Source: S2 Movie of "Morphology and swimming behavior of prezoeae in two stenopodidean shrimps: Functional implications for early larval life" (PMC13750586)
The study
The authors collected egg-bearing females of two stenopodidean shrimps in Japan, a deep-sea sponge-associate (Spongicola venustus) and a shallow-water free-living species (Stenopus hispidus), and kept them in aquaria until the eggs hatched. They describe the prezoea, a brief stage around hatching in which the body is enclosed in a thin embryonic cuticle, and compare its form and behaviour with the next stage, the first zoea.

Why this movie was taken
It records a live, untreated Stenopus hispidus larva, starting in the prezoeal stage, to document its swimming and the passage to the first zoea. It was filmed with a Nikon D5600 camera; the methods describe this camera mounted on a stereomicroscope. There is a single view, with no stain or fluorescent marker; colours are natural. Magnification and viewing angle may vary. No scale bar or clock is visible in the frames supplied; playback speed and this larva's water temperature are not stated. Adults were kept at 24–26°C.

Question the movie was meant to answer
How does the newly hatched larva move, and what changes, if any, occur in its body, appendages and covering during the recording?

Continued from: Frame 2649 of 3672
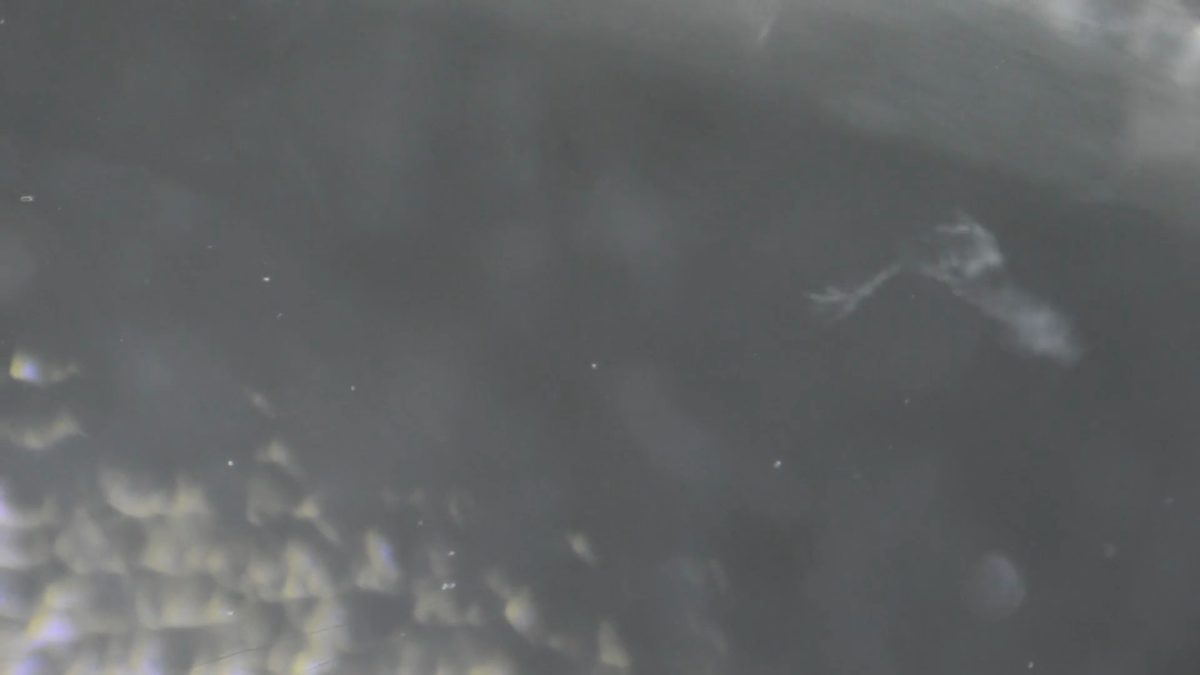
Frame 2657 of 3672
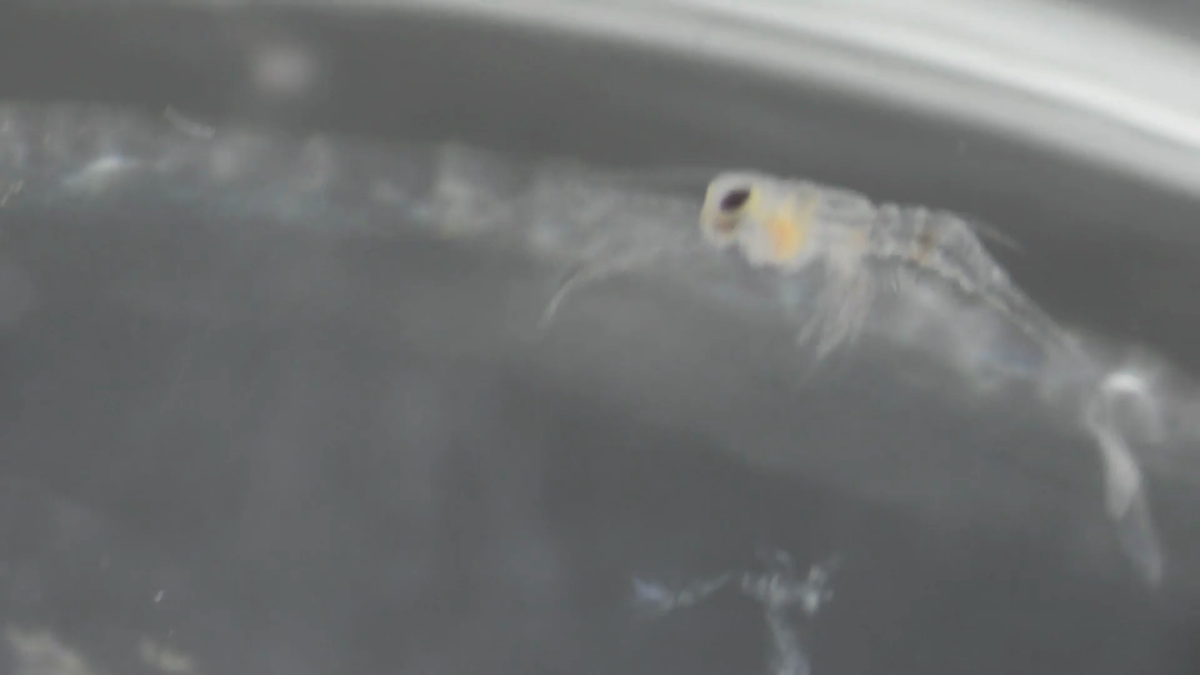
The larva now has the form of a first zoea and appears free of its old covering. The pleon ends in a pale, tapering strip that continues its line, with no crumpled sheath around it, so this is most likely the bare telson seen edge-on. A separate remnant with branching ends, much like the one left behind a few frames before, lies in the water away from the body; it is very probably the same cast, although the change of view breaks continuity.

A slender spine now points backward from the dorsal bend of the pleon, matching the third-segment spine known in stenopodid zoeae; a faint line ahead of the eye is probably the rostrum. Such spines are probably folded flat until the sheath is off. The pleon already bends ventrally where the spine sits, a joint the larva seldom used so sharply while wrapped. The bristly maxillipeds hang below the thorax and the larva barely moves here, so no stroke can be judged.

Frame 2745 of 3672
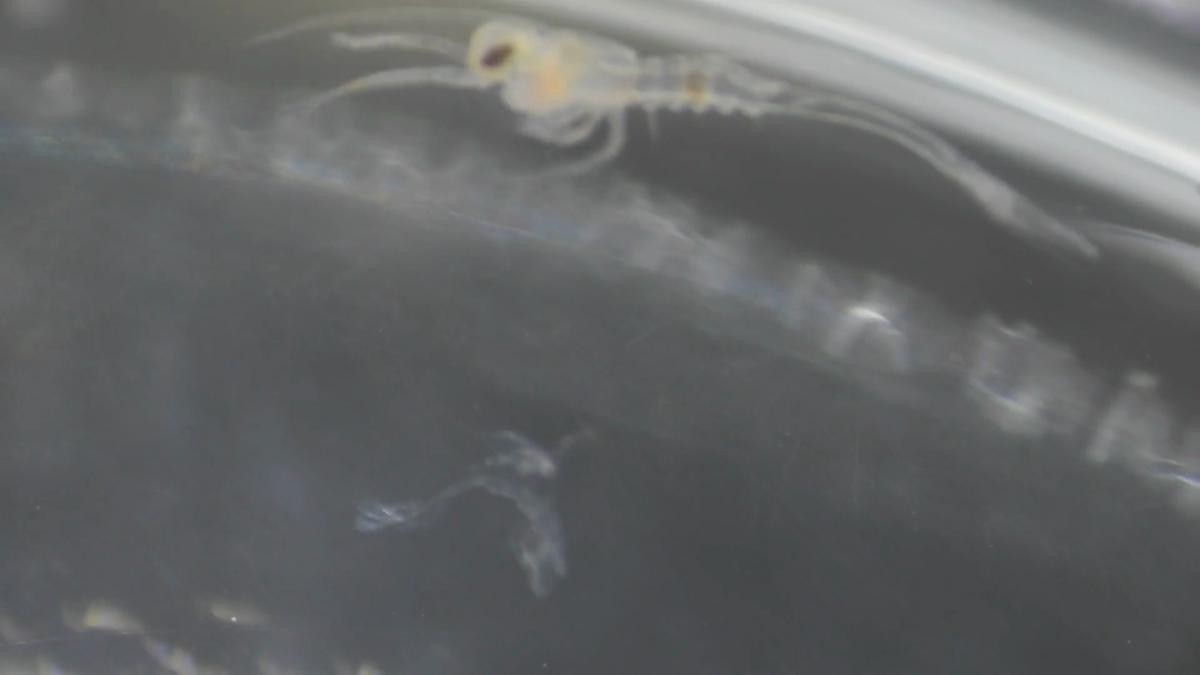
The first zoea is free of its old cuticle and now flexes and extends its pleon through a wide range. It first bends the pleon to a right angle at the level of the dorsal spine, then straightens it within about 14 frames, and the telson opens to view as a clean, ribbed fan with nothing trailing from it. The branching cast lies apart, holding its place relative to the rim, so it is abandoned rather than in tow.

With the pleon straight, the larva nearly holds station while the probable maxillipeds fold forward, swing down and back, then curl under the thorax again. This looks like one slow stroke cycle and strengthens the shift from antennal to thoracic propulsion, as the head appendages stay spread ahead of the eyes. A sudden jerk then smears the pleon and telson across a broad arc, while the head ends up close to where it began; this is a fast pleon beat with little net travel. Last, the larva shifts quickly dorsal side first toward the rim, roughly a third of a body length within seven frames, and turns into profile. A ventrally directed limb beat or another pleon stroke could give that push. The dorsal pleon spine and fine ventral processes stand clear of the body.

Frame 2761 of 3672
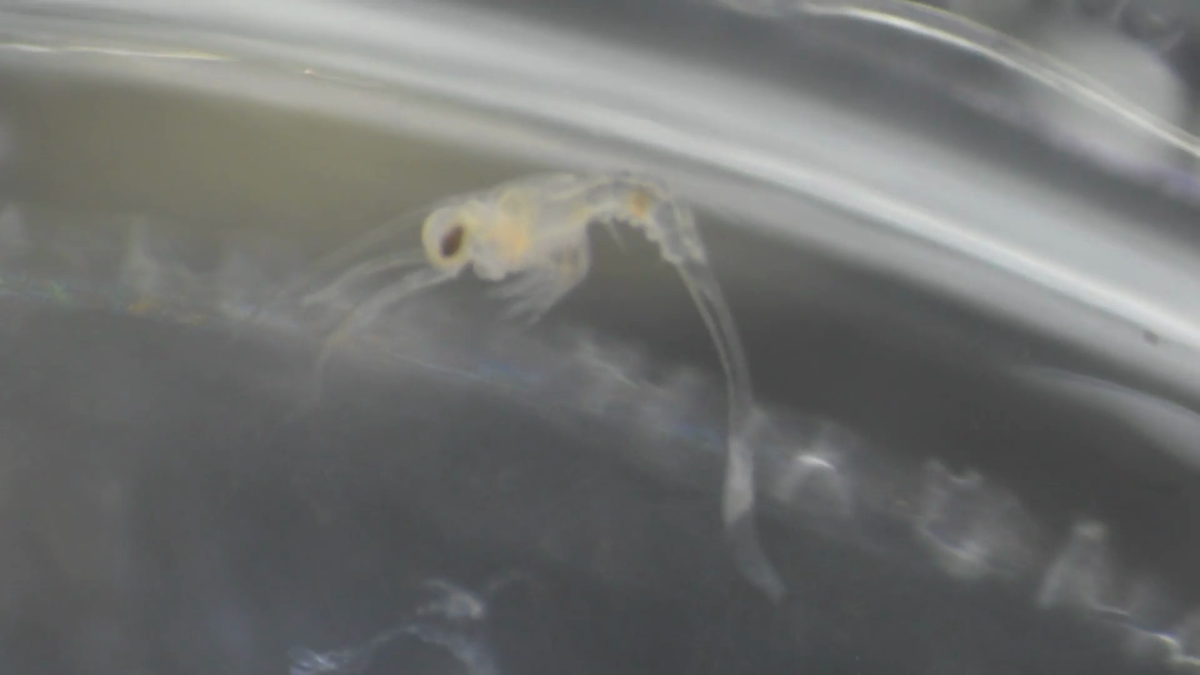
The first zoea again bends its pleon sharply toward its ventral side, probably by contracting the flexor muscles just behind the cephalothorax. The pleon first curves slightly, then swings quickly to hang at nearly a right angle, hinged near its pigmented segment, and holds there at the end. The cephalothorax pitches head-down as the bend rises, a counter-rotation expected when the body flexes in water.

Against the abandoned cast and the rim, the cephalothorax moves only a little, so this is not an effective escape tail flip. The stroke is perhaps too slow, or the telson too narrow edge-on, to push much water; a faster beat, like the jerk seen before, could still move the body. For this bend a postural role is more likely, for pitch control or braking, and a bend at the third segment is typical of stenopodid zoeae.

The probable maxillipeds tuck beneath the thorax, then open downward with bristly ends, while the head appendages stay forward and tilt with the head. Nothing clearly separate trails from the telson.

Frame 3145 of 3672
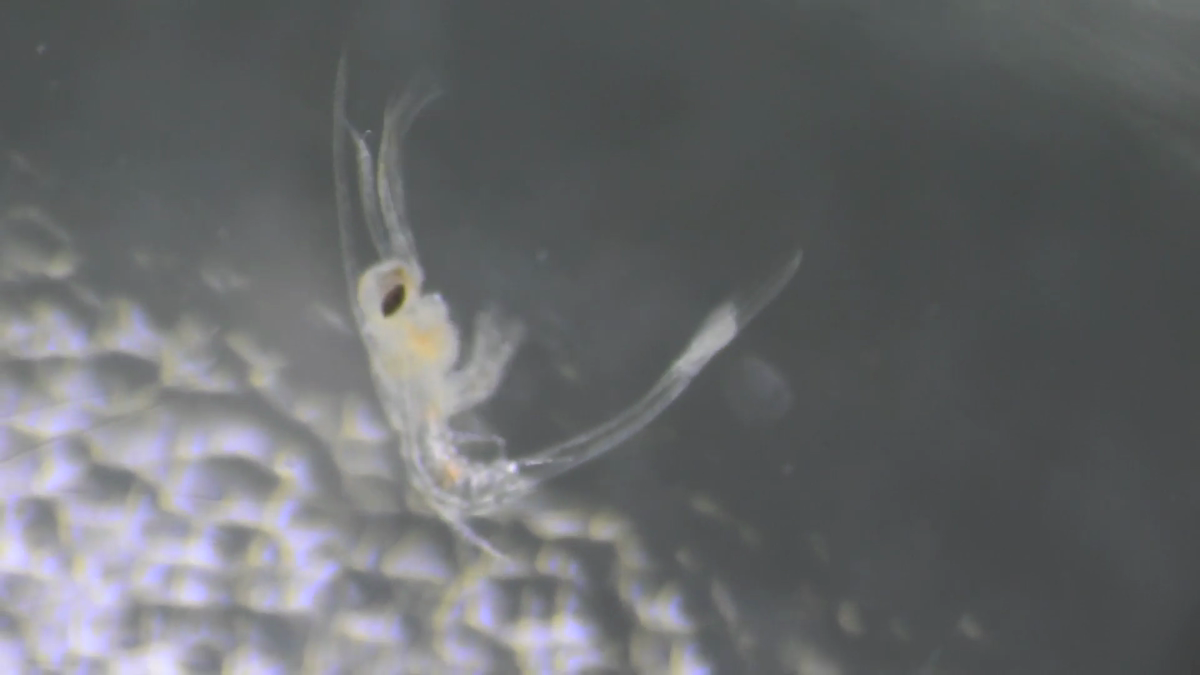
The first zoea repeatedly bends and straightens its pleon, and it now also uses a fast, deep flexion to shoot away from the wall. Beside the rim it goes through at least four rounds of right-angle bending and opening, moving in and out of the focal plane. The head appendages point forward throughout, which further fits their no longer rowing, and when the pleon is straight the telson shows fine rays. These slower bends bring little travel, so alternating flexor and extensor activity there probably adjusts pitch, drag and balance.

One flexion is different. From a nearly straight pose the larva folds hard and, within about seven frames, its cephalothorax is displaced by about 0.4 body length away from the rim while the background stays fixed. Its head still points rimward and the tips of its head appendages are the last parts to leave view, so it travels backward. This is a tail-flip-like stroke, and the pleon therefore can supply thrust when it closes fast.

In the new part of the dish, presumably the same larva is still folded, straightens, then closes again into a deep V that it holds. The probable maxillipeds splay and fold beneath the thorax, but their beat is unresolved. At the deepest bend the dorsal spine projects clear of the body, where it might deter predators. Nothing clearly trails from the telson.

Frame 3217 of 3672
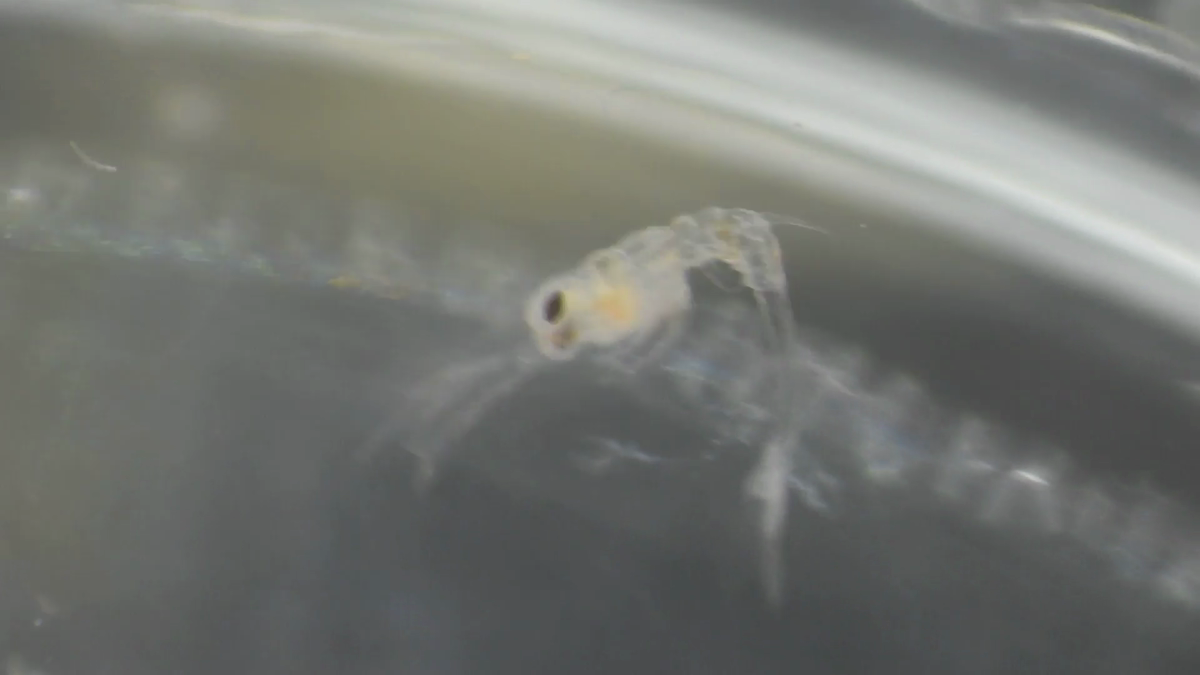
The first zoea cycles its pleon between a deep V and full extension, then leaves and resettles at the rim. It holds the V briefly, then opens it. The cephalothorax swings the opposite way to the pleon, while the whole animal barely shifts against the textured background, so this straightening produces little thrust and more likely resets body attitude. As the body rolls out of profile, the telson widens from a narrow strip to a rayed fan; most of this is probably viewing angle. Nothing trails from it. The larva then closes again, and next extends so fast that the whole body blurs, with the telson spread wide. By the following view it has left a field whose background has not moved, so the departure follows a rapid pleon extension, though its direction and the exact driving stroke are unseen.

The larva next appears beside the rim, its pleon already bent and then hanging at about a right angle; the view moved too, so the route is unseen. The head appendages remain forward, now angled somewhat ventrally. The probable maxillipeds had splayed with separate branches during the extensions. The fine branching strands lying beneath the thorax and beside the telson resemble the abandoned cast and do not join any limb, so they are most likely shed cuticle rather than setae.

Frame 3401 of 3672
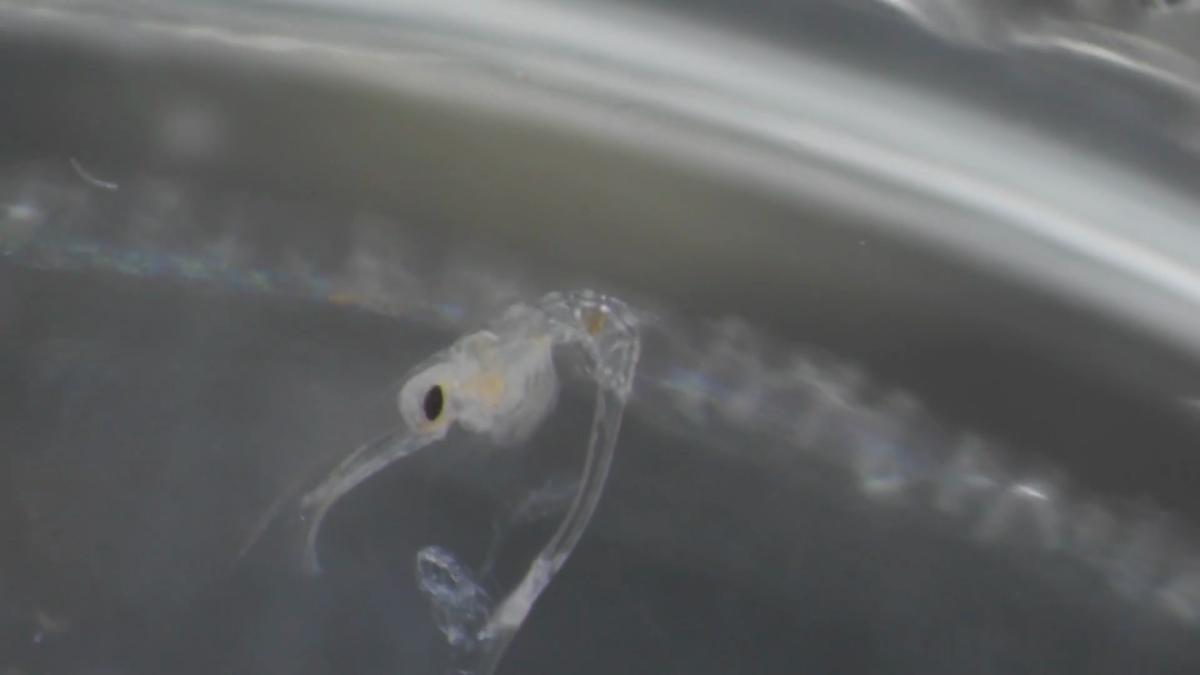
The first zoea extends, jerks clear of the cast with a fast flexion, then refolds and holds the bend, so flexor activity in the pleon can be brief and forceful or sustained. Early on, the body opens from the right-angle bend to nearly straight, head appendages spread ahead of the eyes. Within the next seven frames it is a blur folded at the pleon and displaced about a third of a body length toward the rim, dorsal side first, against an unmoved background; a rapid ventral stroke of pleon or limbs would push it that way. The strands of cast cuticle stay behind. The larva straightens again, and then its pleon closes over some 30 frames.

From there the long posterior pleon stays ventrally folded and closes gradually further, while the larva drifts only slowly away from the rim, by about a sixth of a body length in some 120 frames. Bristly maxillipeds are swept back beneath the thorax and finally blur as the head appendages keep their forward pose; this fits low-thrust beating that helps hold station, though no stroke cycle is resolved.

After refolding, a crumpled cast lies beside the telson and moves forward as the pleon closes, so it is probably snagged or pushed, rather than still attached by an unfinished molt.

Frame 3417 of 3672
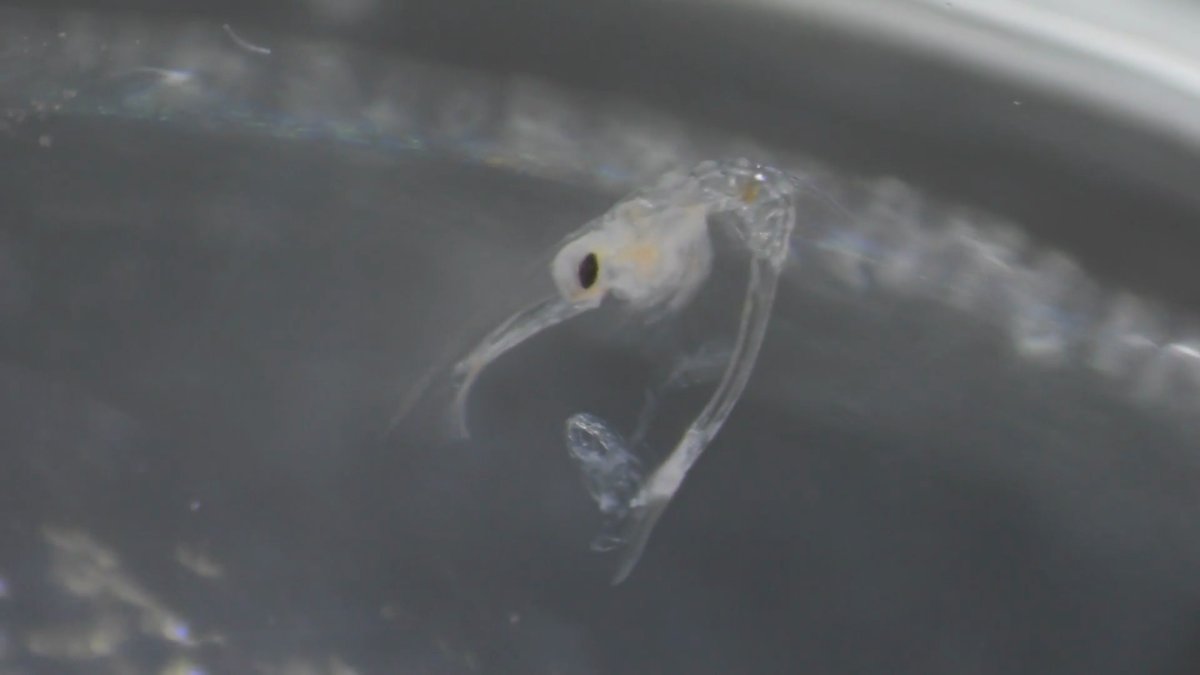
The first zoea keeps its pleon folded without visibly opening or closing it over these few frames, so flexor tone is steady. The view moves, but the cephalothorax, pleon and telson hold nearly the same place relative to the rim marks. The remaining shift is about one percent of body length, which is what the earlier slow drift away from the rim would give in so short a time, so there is no sign that the drift has stopped. The forward-pointing head appendages keep the same pose, so they are not rowing here. The maxillipeds remain a soft blur beneath the thorax, which could mean rapid beating that almost balances sinking, but the larva could equally be resting on the dish or held by the cast.

The whole telson is back in view, with a clean, tapered end beyond the crumpled cuticle. The cast touches the side of the telson and holds its place with it, linked to a wispy strand under the pleon. This supports snagging or simple contact over an unfinished molt, although a small attachment there cannot be excluded.

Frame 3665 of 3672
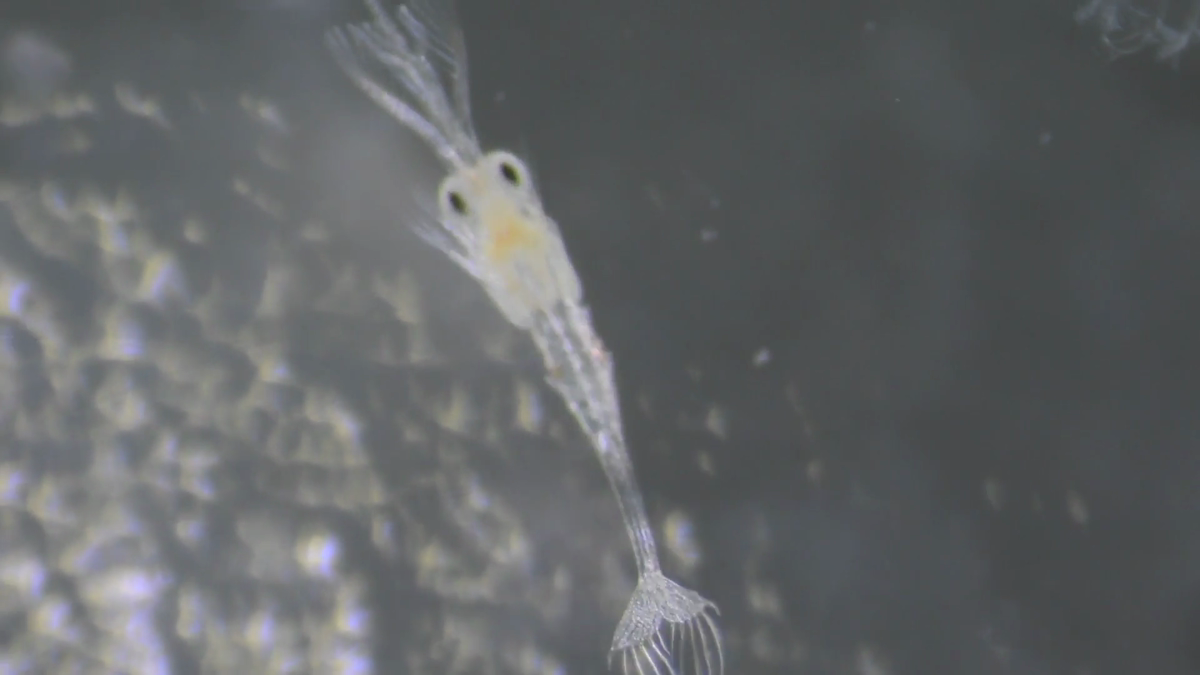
The first zoea opens and refolds its pleon several more times, then throws itself backward from the rim with one fast flexion. The first opening is quick, from a deep fold to nearly straight in about 14 frames, and the telson pulls away from the cast, which stays behind as a separate piece. The cast was therefore only snagged or in contact, and the small attachment I could not exclude is now very unlikely. The pleon then folds deeply again, opens to a full telson fan, half closes and opens once more, while the cephalothorax tilts the opposite way each time and the maxillipeds open and close beneath the thorax. The larva stays near the same rim marks through all of this, so these slower bends are mainly postural.

The departure is different. From a straight pose with the telson fanned, the body is folded and blurred within seven frames and is already moving away from the rim, background fixed; it is almost out of view seven frames later. The head still points rimward, so it travels backward, as expected of a tail flip. When found again beyond the cast it is straight, seen from above, with the head broadly toward the rim.

The feathery head appendages reach forward and the telson fans out with long, clean setae, surfaces that probably add drag and steering, and the spread telson also makes a larger paddle for such strokes. The yellow-orange reserve persists, consistent with yolk lasting through the molt.

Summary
A *Stenopus hispidus* prezoea swims inside a thin cuticle that keeps the next stage's setae and spines furled. Frame numbers serve as times because no clock is given. From frame 1 to about 1769 the larva swam and turned, often head-first, with its pleon mostly straight. Its head appendages, probably antennae, swept sideways and back, so they probably supplied thrust. By about 1940 it had stopped beside the wall and folded these appendages back. A long process, very probably the rostrum, then unbent ahead of the eyes, while the old sheath slid tailward past the telson. At about 2400 the limbs sprang free with bristly ends, then moved in place. Shed material trailed from the telson until it came off between 2640 and 2647, leaving a branching, empty cast. The first zoea then had a clean fan-like telson and a dorsal pleon spine. Its head appendages stayed forward while the thoracic limbs, probably maxillipeds, moved. From 2661 it repeatedly flexed and straightened its pleon. Slower bends brought little travel, but fast flexions (2990, 3620) went with backward departures from the rim. It was straight, telson fanned, at 3665.

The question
The movie answers this partly. It clearly shows a free-swimming larva and then a molt in order: rostrum, limbs, telson. The mode of swimming is less clear. Swept head appendages (465, 1769) support antennal rowing in the prezoea, and another recording of this species shows a rhythmic, paired head-appendage stroke. Limb movements (2545, 2703–2717) support maxilliped beating in the zoea, but no full rhythmic stroke is resolved here, and fast pleon flexion adds a second way of moving. Changes of view break continuity, so the final stroke of release and the larva's identity afterward are inferred.

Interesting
1. The telson was the last part released: the limbs were free for about 240 frames while cuticle still held it. A fine thread ran from the limb sheaths to the telson (about 2227–2400), so one piece of cuticle may be pulled off from both ends. The order is secure in this larva; the pulling mechanism is moderate. High-speed filming of many molts, with staining of the casts, would test it.

2. The zoea made and held deep pleon bends (2661–3620), whereas the prezoea was mostly straight, with occasional bends (about 540, 1667). The cuticle may limit flexion, or the bend may control sinking and pitch. The same joint also closed fast during tail-flip-like jumps. The difference is fairly secure in this larva, but its cause is speculative. Tracking bend angle, limb beat and sinking speed in both stages would help.

3. The yellow-orange reserve persisted to 3665. If it is yolk, it could fuel the molt and delay the need to feed. Persistence is clear, identity only probable. Lipid staining and survival of starved larvae would test this.

